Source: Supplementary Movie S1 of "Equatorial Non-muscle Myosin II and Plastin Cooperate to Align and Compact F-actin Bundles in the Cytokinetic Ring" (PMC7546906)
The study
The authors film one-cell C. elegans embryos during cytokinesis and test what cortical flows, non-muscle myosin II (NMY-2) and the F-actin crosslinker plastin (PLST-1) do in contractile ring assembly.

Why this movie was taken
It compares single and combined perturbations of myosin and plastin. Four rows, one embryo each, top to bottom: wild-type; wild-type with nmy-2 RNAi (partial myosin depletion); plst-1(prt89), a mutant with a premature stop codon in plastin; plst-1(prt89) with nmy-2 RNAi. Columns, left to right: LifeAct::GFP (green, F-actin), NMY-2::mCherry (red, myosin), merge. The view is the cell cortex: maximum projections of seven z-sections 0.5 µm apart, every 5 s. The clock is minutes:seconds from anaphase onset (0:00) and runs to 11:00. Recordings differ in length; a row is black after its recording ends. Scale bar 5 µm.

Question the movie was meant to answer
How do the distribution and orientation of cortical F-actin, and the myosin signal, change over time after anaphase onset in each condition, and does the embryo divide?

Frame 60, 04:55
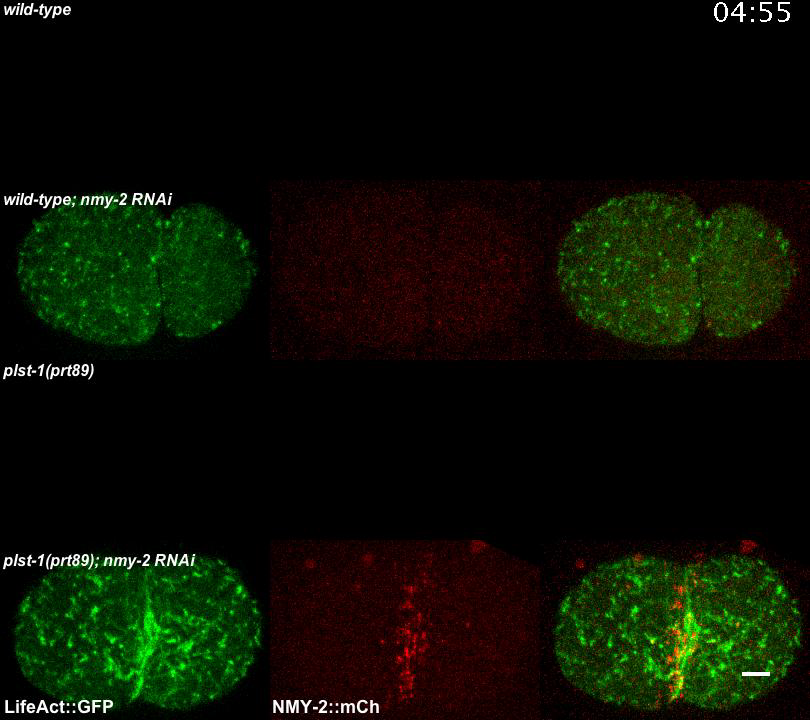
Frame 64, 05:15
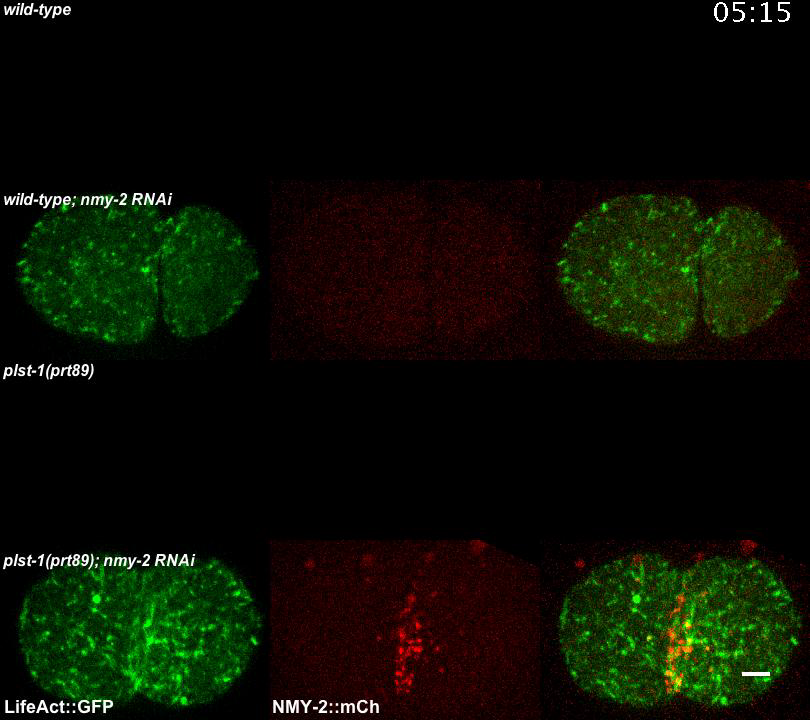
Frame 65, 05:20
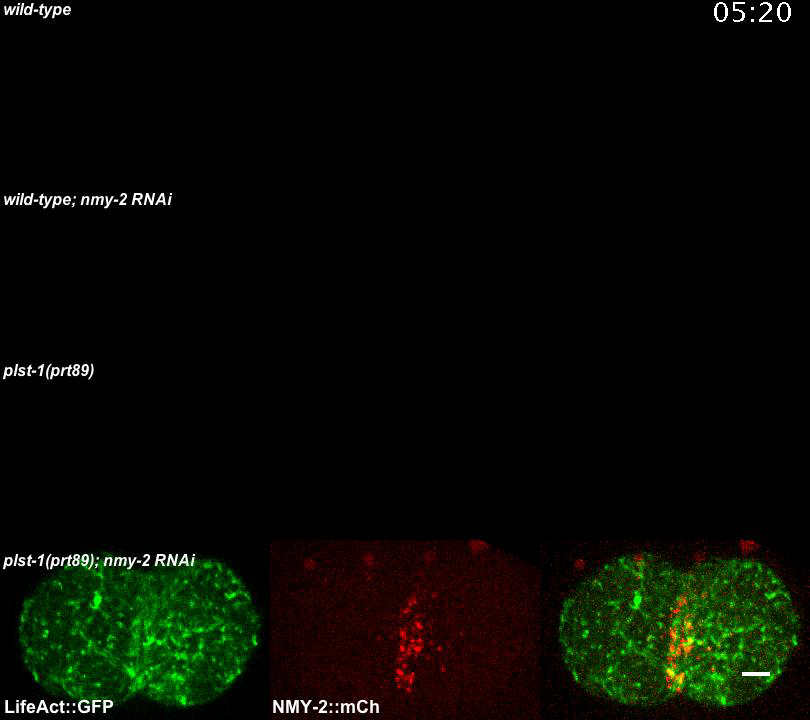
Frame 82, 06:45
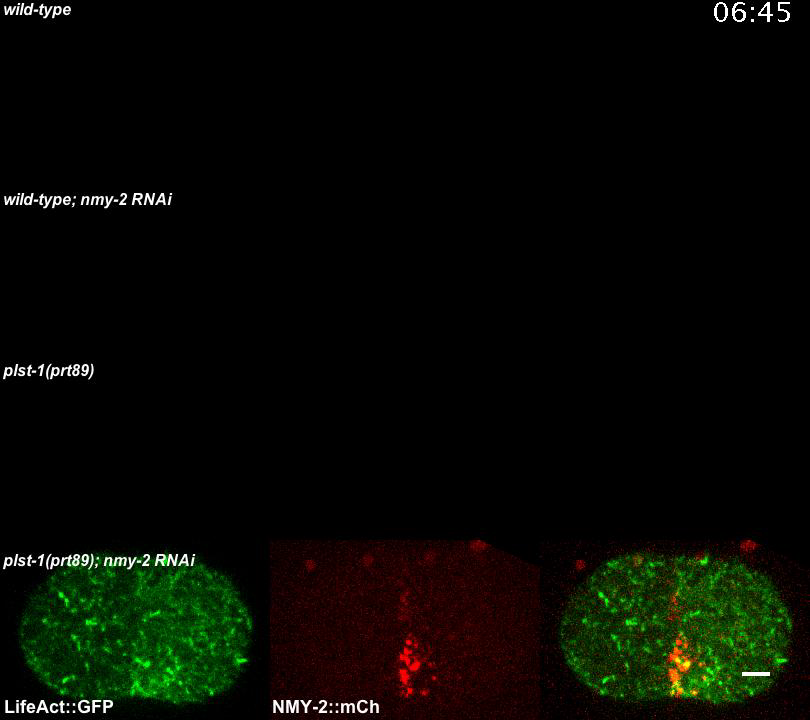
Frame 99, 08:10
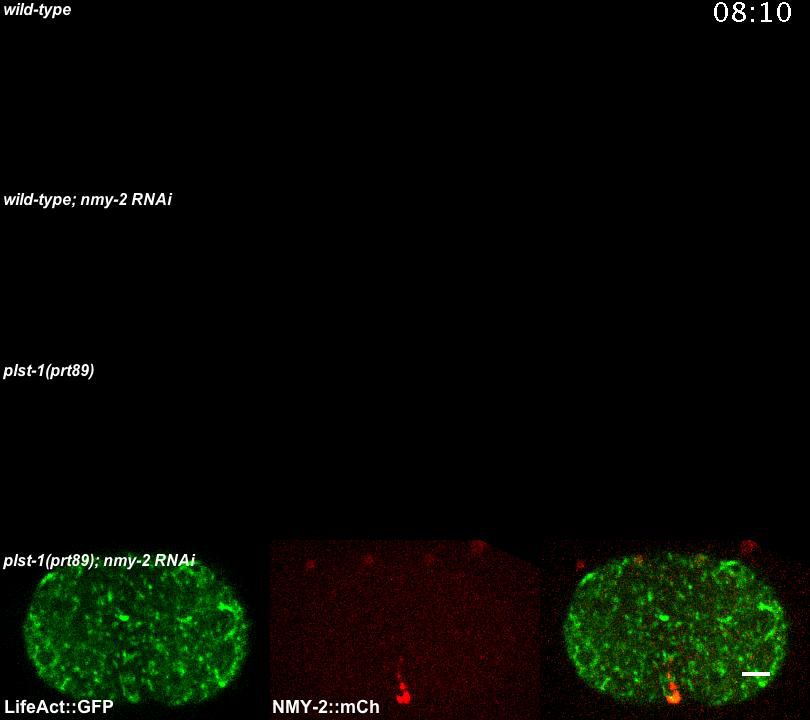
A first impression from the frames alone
The equatorial motor coarsens into a one-sided clump while the shallow furrow relaxes. Seen: a ragged NMY-2 column with foci around most of the visible equator becomes fewer, larger, brighter foci. These end as one clump near one edge, with only a faint trail on the other side. The notches shrink from about 2 to 3 µm to about 1 µm or less while the motor signal is still near its maximum. Equatorial cortex drifts the same way at about 3 to 5 µm/min, so rotation explains part of this. Inference: with poor crosslinking, each focus may pull nearby filaments into itself, so the ring coarsens into a clump instead of carrying hoop tension. Motor amount and furrow depth are then uncoupled.

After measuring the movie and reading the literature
Failing division ring gathers, then drifts out of view
In one worm embryo short of both its main division motor and an actin crosslinker, the motor band gathered into a bright patch, mostly while the furrow was deepening, and was then carried around to the side of the cell as the furrow relaxed; a motor-depleted embryo that kept the crosslinker and divided also gathered, though less strongly.

This is one embryo of one, seen from one side. The decisive tests (whole circumference, RhoA reporter, replicates) cannot be run on this movie.

The sequence the first reader described is present, but it has two overlapping phases. From about 4:25 to 5:45 (frames 54-70) the equatorial NMY-2 band accumulates and shortens along the circumference. At frames 62-70 its upper part moves down at about 3.5 um/min and its lower part up at about 2 um/min, with actin similar. A central 12.5-um segment shrinks to 8.2 um by frame 68 and 5.4 um by frame 80, with LifeAct agreeing, while the visible chord falls only 8% over the whole span. Another segment gains 1.75-fold signal, so motor is added as well as compressed. The furrow deepens to 3.0 and 2.3 um in this phase.

From about 6:00 the band and surrounding actin mostly translate together to the lower edge. Notches fall to about 1 um by frame 82 while visible motor is still 82% of maximum, and the frame-89 area jump does not restore them. The final one-sided clump is therefore mainly a gathered patch carried out of the imaged cap.

The controls cut both ways. Against the crosslinking mechanism, the nmy-2 RNAi embryo, which has plastin and divides, narrows from 12.7 to 5.4 um, and its NMY-2 segment shortens 42% in 80 s, against 43% here. At matched 2-3 um notch depth, strong narrowing appears in 2 of 2 myosin-depleted embryos and 0 of 2 others, so in these four it follows low myosin. For the mechanism, LifeAct shortening is larger here (46% against 26%), and shortening continues in frames 72-80 after the furrow starts to relax. The tracker's two channels disagree in the plst-1 row, and control narrowing is partly loss from the focal slab, so these comparisons are weak.

Seen: gathering, drift, and relaxation with motor present. Untested: why the band fails, whether it was incomplete, whether foci pull filaments into themselves, and whether the drift is compression-induced.

The source paper, in the parts opened, uses this myosin channel only to report slower accumulation. The nearest opened paper, PMC10709429, already shows circumferential compression of NMY-2 foci during normal asymmetric closure. What remains is a single new case: such compression followed by relaxation and drift when both plastin and myosin are low.

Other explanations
1. Self-gathering through poor crosslinking (first reader): the band pulls filaments into itself, coarsens and loses hoop tension. For: real convergence after drift is separated; strongest LifeAct shortening of the four embryos; shortening continues in frames 72-80 with no ingression. Against: most shortening accompanies deepening; one clear pre-drift merger only; NMY-2 shortening matches the plastin-containing nmy-2 RNAi embryo that divides; strong narrowing follows myosin RNAi (2 of 2) and not plastin loss alone (0 of 1). About 20%.

2. Exit from the cytokinetic state: RhoA signalling decays, motor is lost, the remnant drifts. For: late timing; segment A-D loses 22% of signal in frames 72-88 before full exit. No RhoA reporter. About 13%; could combine with the best explanation.

3. Pure drift with no contraction. Against: opposite end velocities in frames 62-70 and a 57% segment loss by frame 80 while the chord falls 8%. About 3%.

4. Focus, bleaching or display artefact. Against: flat background, fixed outside spots, notches not restored after the frame-89 jump. About 4%, because only a thin cap is imaged.

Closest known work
Nearest: PMC10709429 (opened). In uncompressed zygotes, ring constriction drives circumferential compressional flow at the lagging cortex, measured from NMY-2 foci spacing. Same: foci converge along the equator. Differs: normal division. Left as new here: one doubly perturbed embryo in which such compression is followed by relaxation and drift.

PMC6803361 (opened): compression-induced rotational flow, anisotropic NMY-2, furrow disintegration at high load, a dissolving furrow in rga-3 RNAi. Differs: no plastin loss or myosin depletion in the passages read; faster flow.

PMC9618044 (opened): hierarchical myosin aggregation in yeast ring ghosts without turnover, with tension loss and fracture in simulation. Differs: turnover removed, isolated rings; here much brightening is net gain.

PMC12013513 (opened in part): unilateral furrowing with asymmetric RhoA signalling; one-sidedness can be normal.

PMC5354522 (opened in part): zygote contractile instability checked by RhoA pulses.

PMC6857588 (opened in part): motor mutants; no matching patch displacement in the passages found.

PMC6226289: abstract only. Ding et al. 2017 on plastin: cited by the source, not found in search, not read.

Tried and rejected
- My own first claim that gathering is the same in all rows: rejected. At matched two-sided notch depth (2-3 um) the threshold-free relative width is 0.53-0.47 in row 2 and 0.57 in row 4, against 0.67-0.70 in row 3 and 0.70 in row 1 (row 1 depth 2.0/3.8).
- My claim that all rows drift the same way: rejected; tracked cortex moves up in rows 1 and 3. Their median NMY-2 nevertheless ends at 0.67-0.72, largely as signal leaves the focal slab.
- My first reading that neighbouring equator is stretched: not kept; new cortex also rotates into the widening gap.
- Coarsening as unique to the double perturbation: rejected for NMY-2 (row 2), not for the size of LifeAct shortening.
- Rigid translation throughout frames 72-88: rejected; segment 7.1 to 5.0 um.
- Drift or refocus as cause of notch loss: rejected.
- Late bottom-notch readings of 1-2 um (frames 102-126): left uninterpreted, noisy outline.

